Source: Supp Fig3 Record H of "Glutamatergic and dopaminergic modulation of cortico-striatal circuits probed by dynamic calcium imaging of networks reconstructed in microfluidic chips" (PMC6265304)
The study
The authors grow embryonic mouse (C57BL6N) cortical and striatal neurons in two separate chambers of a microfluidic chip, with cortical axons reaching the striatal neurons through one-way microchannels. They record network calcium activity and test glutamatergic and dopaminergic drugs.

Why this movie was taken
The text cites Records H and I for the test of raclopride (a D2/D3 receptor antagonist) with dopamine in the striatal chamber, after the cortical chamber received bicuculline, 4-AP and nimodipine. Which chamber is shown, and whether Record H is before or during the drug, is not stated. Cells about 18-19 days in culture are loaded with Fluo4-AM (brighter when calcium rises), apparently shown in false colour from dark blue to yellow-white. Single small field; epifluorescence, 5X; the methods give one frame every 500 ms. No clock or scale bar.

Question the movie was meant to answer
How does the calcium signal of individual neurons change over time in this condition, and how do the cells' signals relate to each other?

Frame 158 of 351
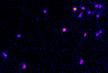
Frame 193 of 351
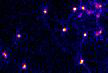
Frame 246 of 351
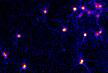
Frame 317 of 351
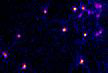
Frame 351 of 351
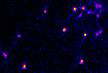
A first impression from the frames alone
One early-recruited neuron steadily lengthens its calcium transient while the network signal shrinks. Seen: this cell reaches half recovery about 1 s after the upper isolated neuron in the eighth and ninth bursts, about 2 s after it near 112 s, and 3-4 s after the isolated cells by the last complete bursts. It is still bright at frames 261, 281, 301 and 341, when both isolated neurons and the haze are low. Its onset stays early, so late recruitment is not the cause. Uniform bleaching or falling network drive would not lengthen one cell selectively. Inference: growing after-discharge, slower extrusion or mitochondrial release, loss of a potassium brake, or early calcium dysregulation from dye or light.

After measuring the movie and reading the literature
Two striatal neurons recover slower with each burst
In one dish of mouse striatal neurons bursting together, 2 of 12 measured cells took longer and longer to bring their calcium back down; in the next recording of the same cells both started fast and slowed again, one of them ending stuck at a high calcium level, and the cause is unknown.

What cannot be tested comes first: there is no voltage, light-dose, vehicle or raw-fluorescence control, and no other dish clearly repeats the effect. What follows is a solid observation in one dish with an open cause.

Striatal neurons here are driven by cortical axons into shared calcium bursts about every 10 s. The supplement says Record H shows the striatal chamber before dopamine drugs.

The reader's cell behaves as described. It joins every burst early, but its half recovery moves from 4.1-4.9 s in the first eight bursts to 5.8-6.9 s in the last complete ones, while isolated neurons lose about half their amplitude and become slightly briefer. Time above a fixed brightness, which no fixed monotone colour scale can fake, rises from about 4.5-5 to 6-7.5 s (rho 0.89). Its surroundings are already dark. The tail lengthens; the top hardly does.

It is not alone: 2 of 12 measured cells lengthen at the mid level, two more do so temporarily, and five shorten strongly.

Record I is the same field after dopamine plus raclopride. The cell starts fast again (3.5-3.9 s) and slows to 9-10 s. Two others, C and H, slow from about 2.5 to over 10 s and then stay high. Brighter resting cells slow more in this record (rho 0.67, 16 cells).

Several measurements speak against a simple story. Slowing in Record H does not predict slowing (p 0.11) or rising floors (p 0.24) in Record I, and resting brightness does not go with slowing in Record H (p 0.25). Two cells whose floors rose had not lengthened before; the strongest cell never got stuck. In Record I mild slowing is widespread, including the isolated cells (2.2-2.4 to 3.9-4.9 s), and three slow cells did not restart fast. Record F shows mild general lengthening, and Record B falling floors.

Seen, then: selective slowing in two cells, and its return in the next recording. Untested: why. I put gradual weakening of calcium control under bursting, dye and light at 0.4, and a longer electrical discharge at 0.3; the slower late fall leans to the first but a tapering discharge could mimic it. Drug cannot explain Record H but may shape Record I.

The paper does not report this: Figs 2 and 4 show frequency and synchrony, and its analysis removes slow drifts and keeps single peaks. The nearest opened paper describes delayed calcium loss under glutamate. What remains new is the burst-by-burst sequence, in two cells of one dish: a caution and a lead.

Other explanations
- Longer after-discharge or loss of a potassium brake (for example 4-AP reaching the striatal chamber and washed out on medium change), clearance normal. Likelihood 0.3. For: shoulders in X near frames 285 and 304; fast restart after medium change. Against: the late fall between fixed levels is itself slower (X, 120 to 80: about 1 s early, 3.4-3.6 s in bursts 15-18), though a tapering discharge could do this. Not tested: no voltage.
- Light/dye toxicity as the specific cause: a subset of the best explanation, inseparable here. For: brightness link in Record I. Against: none in Record H; Records B and D do not show it; length of any dark gap unknown.
- Changing network drive (longer bursts, drug): explains part of the widespread slowing in Record I. Likelihood 0.1 for X; it fails in Record H, where haze duration is flat (rho -0.05).
- Ordinary cell-type difference: 0.1 alone; explains why a cell is slow, not why it changes.
- Astrocyte: 0.03. X is small, early, and follows every burst.
- Display scale, clipping, spill-over, codec, briefer references: 0.05.
- Bursts coming closer: 0.02. Late Record H intervals are 9.5-11 s, as early ones.

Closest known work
- PMC9313431 (opened), nearest: cortical neurons given excitotoxic glutamate lose calcium control after variable delays; about half within two hours; recovery rare. Same: only some cells, delayed, sustained high calcium. Differs: bath glutamate, longer times, and no burst-by-burst slowing or fast restart in the passages read. Left as new: that sequence, in 2 cells of one dish.
- PMC2835761 (opened): Fluo-4 induces long calcium spikes in some clock-nucleus neurons, blamed on calcium buffering. Same: dye-related, cell-selective long events. Differs: no shared bursts, no progressive lengthening in the passages read.
- PMC11452489 (abstract only): calcium transients in culture mainly reflect plateau depolarisations. Bears on the discharge rival.
- PMC3790310 (abstract only): corticostriatal responses last longer in direct-pathway neurons than in indirect-pathway neurons; it tests calcium-activated potassium currents. Explains cell differences, not drift over minutes.
- PMC6265304 (source, opened): does not report it.

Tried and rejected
- Colour scale, clipping, halo: do not make the effect.
- Only the references changed: no; they shorten, but X lengthens at a fixed level.
- Uniqueness: false; C too, and G and H for a while.
- Prediction of Record I by Record H across 16 cells: not significant (rho 0.42, p 0.11; floor rise 0.31, p 0.24). Resting brightness vs Record H change: not significant (0.30, p 0.25).
- Automatic width measure: Record H 3 of 29 cells above rho 0.6, 2 below -0.6. Record I 6 of 18, median width 3.8 to 4.5 s. Record B 1 of 25, median 3.4 to 3.5 s, though two cells gained 1.4-1.5 s. Record F 2 of 15, but the median rose from 2.7 to 3.75 s, a mild field-wide lengthening that I cannot dismiss; one cell went from 2.0 to 4.9 s. A flash contaminates late Record F.
- Record D read every second frame and Record G inspected as traces only (one cell at 47,7 has long tails): no widths measured, so they are not proper negatives.
- Single-exponential tau is descriptive only; late falls are shouldered. Half-fall is missing where bursts overlap.

